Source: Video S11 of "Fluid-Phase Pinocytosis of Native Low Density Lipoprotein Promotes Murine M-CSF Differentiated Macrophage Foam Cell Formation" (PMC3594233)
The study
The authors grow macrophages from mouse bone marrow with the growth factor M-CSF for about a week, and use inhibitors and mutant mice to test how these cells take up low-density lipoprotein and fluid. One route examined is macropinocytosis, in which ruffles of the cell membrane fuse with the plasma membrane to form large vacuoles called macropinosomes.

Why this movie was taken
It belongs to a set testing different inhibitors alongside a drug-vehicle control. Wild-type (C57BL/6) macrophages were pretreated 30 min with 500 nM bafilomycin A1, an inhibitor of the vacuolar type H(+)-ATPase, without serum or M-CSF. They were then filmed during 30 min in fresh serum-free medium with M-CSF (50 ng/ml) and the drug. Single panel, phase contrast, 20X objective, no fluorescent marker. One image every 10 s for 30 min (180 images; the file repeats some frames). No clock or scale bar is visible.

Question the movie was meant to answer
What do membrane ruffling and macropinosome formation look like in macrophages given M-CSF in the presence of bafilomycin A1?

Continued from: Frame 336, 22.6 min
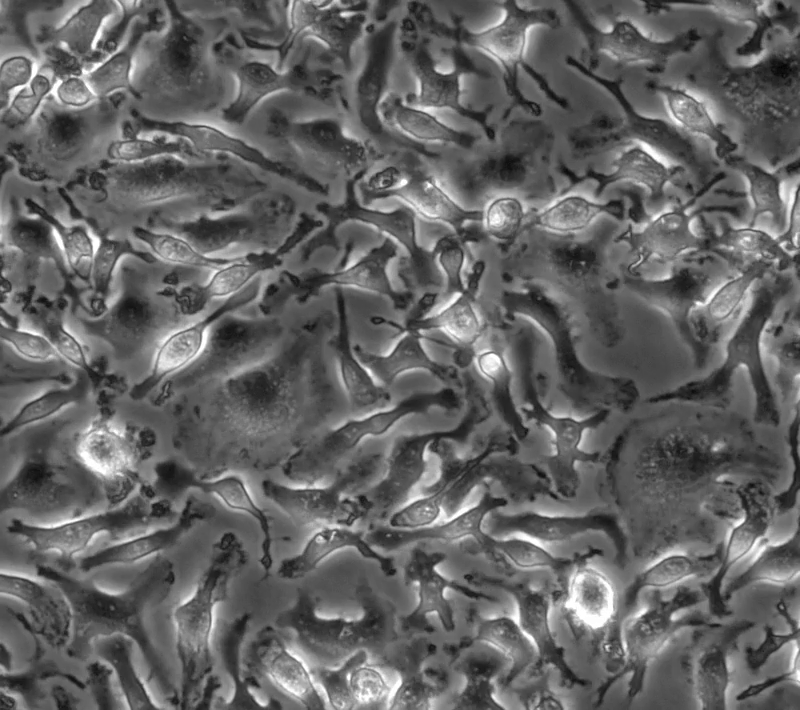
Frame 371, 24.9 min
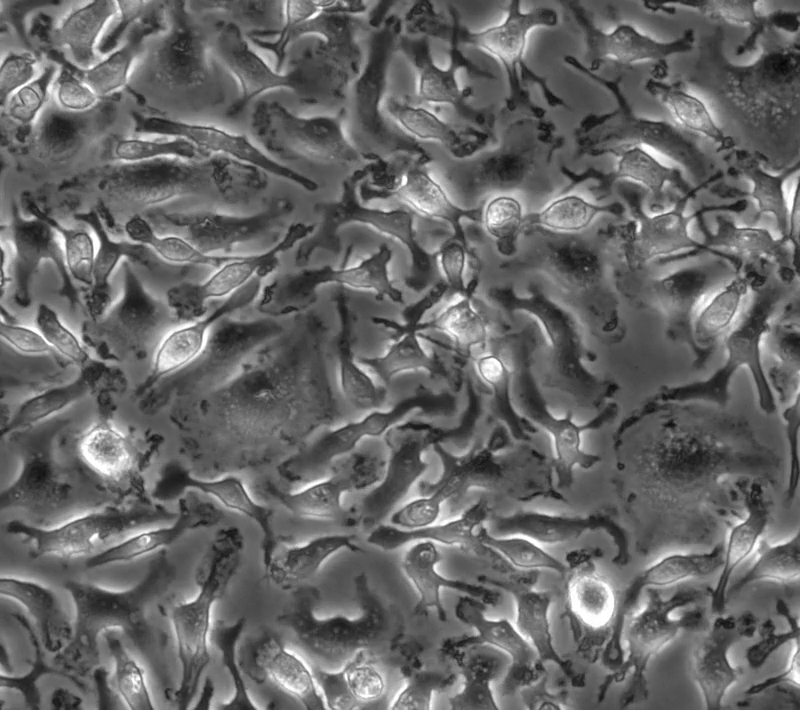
The macrophages are folding ruffles into cups again, and one can be followed for over a minute. A small branched cell in the lower middle raises a curved fold at its crumpled upper end by about 23.5 min, and the loop curls over it at 23.7 to 24.1 min; by 24.9 min that end is a smooth, rounded head containing a round, outlined body. A sealed macropinosome would fit, but so would an open cup or a newly visible nucleus; persistence and movement inward would help decide. On the elongated cell just above, a fold narrows into a small bright body, although a gap between overlapping cells could look similar.

The arched cell's bright-rimmed bodies are gone by about 23.1 min, so my suggestion that they were macropinosomes is weakened; its end then broadens into new ruffles. Nearby, a dorsal fold patch gathers from 23.7 min and becomes rounded. The broad cell on the right again gains folds along its upper margin. Actin-driven cup formation thus continues in bafilomycin, without widespread large vacuoles.

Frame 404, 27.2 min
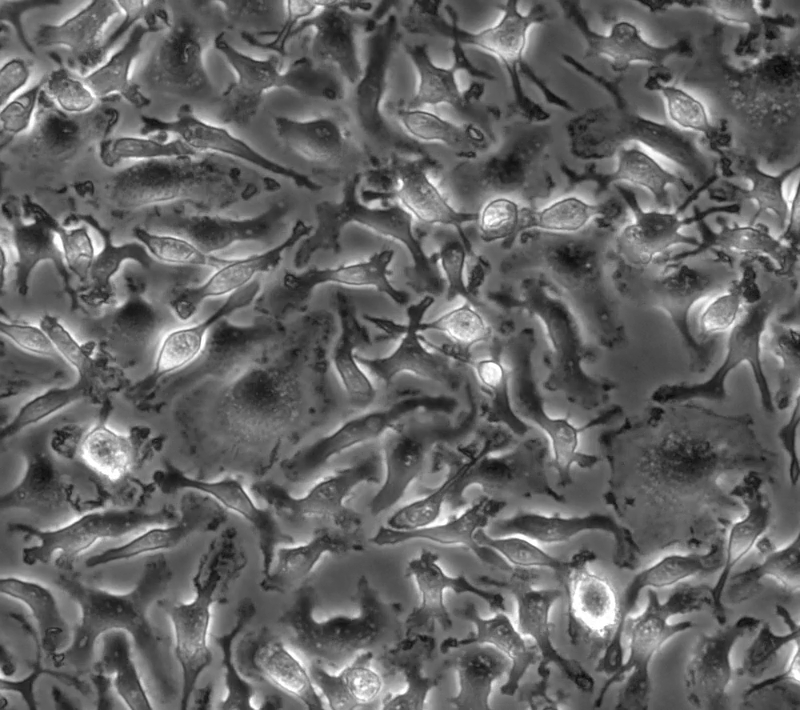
The macrophages are still opening and dismantling ruffles, and the cup followed in the last interval has not held up. In the small branched cell in the lower middle, the outlined body stays at the edge of the cell to about 25.9 min, then the smooth head breaks into a crown of folds and the body is lost. This weakens my macropinosome reading; a slow, open cup fits better.

At the edge of the thin sheet facing the bare gap, a small looped fold flickers at one site until about 26.8 min, while a dark ring nearby is gone by 26.0 min, neither leaving a clear vacuole. The rounded, bright cell on the left now raises folds on both flanks, so poorly spread cells can ruffle too.

Mid-field, the branched, bright cell withdraws the thin sheet toward its small round neighbour by 26.8 min and becomes compact, probably as contraction outweighs protrusion. Nearly half an hour into filming, bafilomycin has not stopped actin turnover, but tiny or short-lived macropinosomes cannot be excluded.

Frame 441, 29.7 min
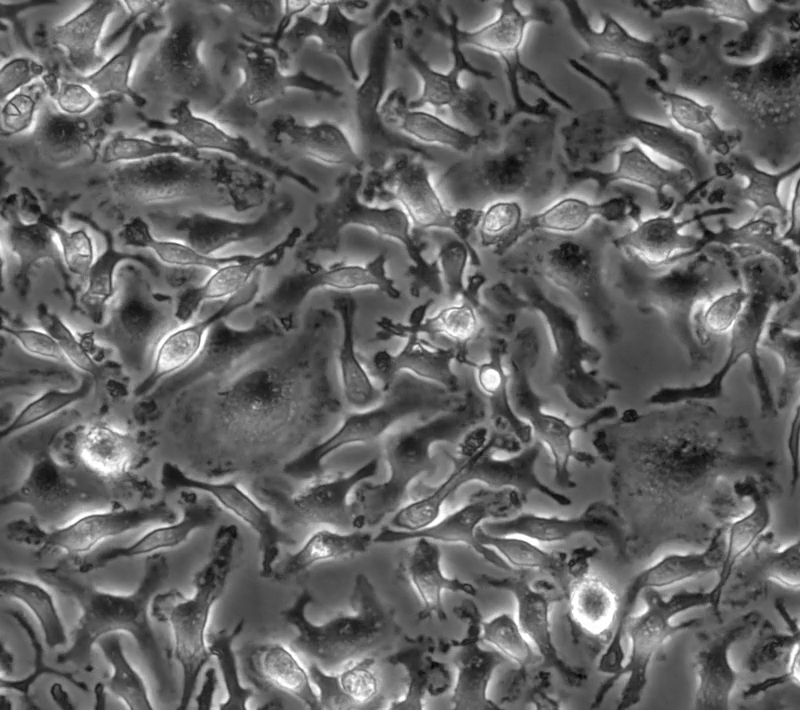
The macrophages end the half hour still building ruffles. A long, thin process in the middle of the field shows the cycle again: folds gather at its tip by 28.0 min, tighten into a loop by 28.4 min, surround a paler centre at 28.9 to 29.3 min, then lie as crumpled clusters at 29.7 min. An open or repeatedly folding cup fits better than a sealed macropinosome. Just below that tip, a broad, dark cell extends a pointed arm by 28.4 min, so protrusion continues too.

The small branched cell in the lower middle loses its crown of folds and ends with a smoother, tapered end. To its left, the arched cell shortens and thickens: a round outline shows in its body at 29.0 to 29.3 min, and the same place turns bright and granular by 29.5 to 29.7 min. That is probably the nuclear region rounding up as the cell contracts, though vesicles could add to it. A compact cell near the upper left edge shows a V-shaped partition at 29.7 min that was not evident at 28 to 29 min; a surface fold or cell boundary fits such a quick return better than a vacuole.

V-ATPase activity is therefore not needed for sustained ruffling here, assuming the drug worked. Few large vacuoles are convincing, but phase contrast cannot rule out small macropinosomes.

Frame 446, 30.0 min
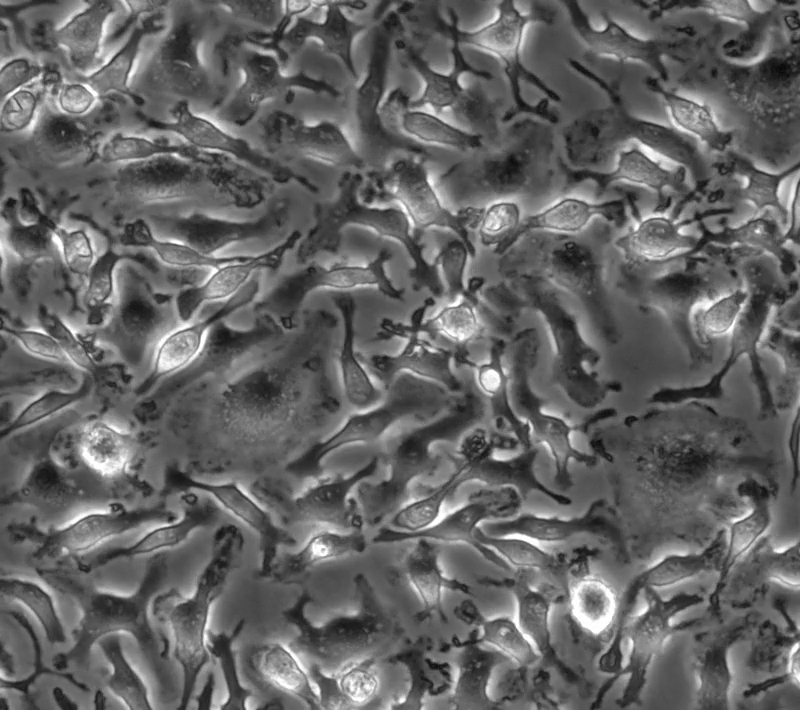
The macrophages are still ruffling in the last 20 seconds, and these frames show how quickly a fold can be dismantled. Mid-field, just left of the small, rounded, bright cell, a dark, round fold at a process tip still looks like a ring at 29.9 min and has fallen into an irregular, smaller clump by 30.0 min, leaving no clear vacuole. That speed fits a ruffle falling back as its actin disassembles better than a sealed macropinosome. The long, thin process nearby keeps its crumpled cluster at the tip, so individual sites run on different cycles.

In the arched cell left of the small branched one, the bright, granular area resolves into a single round, bright body with a darker centre by 30.0 min. It sits where a round outline had already appeared as the cell shortened, so the nucleus of a thickening cell is more likely than vesicles fusing; the film ends before this can be tested. The upper-left cell keeps its V-shaped partition, still ambiguous. Ruffling therefore lasts to the end in bafilomycin, with closure unproven.

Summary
M-CSF activates CSF1R and, from other work, PI3-kinase and Rac; actin then raises ruffles that organise into cups (ruffle closure) and seal as macropinosomes (cup closure; PMC4310286). V-ATPase normally acidifies these later, the step bafilomycin blocks.

The macrophages already carried folded margins at 0 min, and by 2 min those folds were turning over within tens of seconds. At 1.4 min a fold cluster below a mid-field spindle-shaped cell held round, bright bodies; a neighbouring ruffled cell then kept one small, round vacuole from about 4.4 to 7.6 min, the best macropinosome candidate in the film. Between 4 and 6 min, the spindle-shaped cell re-extended a retracted end and turned its tip into a ruffling lamella. Around 8 min, the broad cell on the right lost most of its folds without an obvious large vacuole, then ruffled again. From 9 to 24 min, folds on several cells curled into loops or cups, and one process tip did so repeatedly at 17–22 min. An outlined cup at 24.9 min broke into folds from about 26 min. Ruffling continued to 30 min. Most cells stayed attached and changed shape reversibly, with no build-up of large vacuoles.

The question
With M-CSF and bafilomycin, the macrophages ruffle vigorously at process tips, along margins and on upper surfaces: compare 0, 8.1, 16.2 and 30.0 min. Macropinosomes are what they lack. Cups form (10.1, 17–22, 28–29 min), but nearly all fall back; the small vacuole at 4.4–7.6 min is a rare exception, and its closure was not seen. The paper's control films sharpen this. Compact, bright, round bodies average about 2 per frame here, against about 5 to 25 in three drug-vehicle films with M-CSF and about 1 in cells deprived of M-CSF. Transient fold-like area, about 11%, resembles two of those vehicle films (11 and 15%) and exceeds the deprived cells (7%). So ruffling looks preserved while visible macropinosomes are scarce, as if a step between cup and lasting vacuole fails or the vacuoles are lost quickly. Caution is needed: these are single fields differing in density and contrast, and the vehicle cells already held vacuoles when filming began. Phase contrast does not report pH or whether the drug worked.

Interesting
1. Cups without vacuoles. PI3-kinase inhibition with LY294002 is known to block cup closure but not ruffle closure (PMC4310286), so bafilomycin may produce a similar outcome by another route, or may make vacuoles shrink or fuse early. I am fairly confident of the scarcity, not of its cause. Fluorescent dextran with a membrane dye, with and without drug, would separate failed sealing from rapid loss.

2. One process tip below the small, rounded, bright cell built and lost loops repeatedly at 17–22 min. It may be a local signalling hotspot that refires. I am fairly confident of the recurrence, not of its cause. Imaging PI3-kinase products and actin with live reporters would test it.

3. A bright body beside the nucleus of the broad cell on the right is faint by 5 min, brightest at 17–21 min and dim again after 27 min. It could be a long-lived vacuole or a thick spot in the cell. My confidence is low; a fluid-phase dye would tell. The partitioned, rounded interiors in the upper-left cells (16.2, 22.6, 30.0 min) are probably folds or cell boundaries, since one vanishes at 28–29 min and returns.

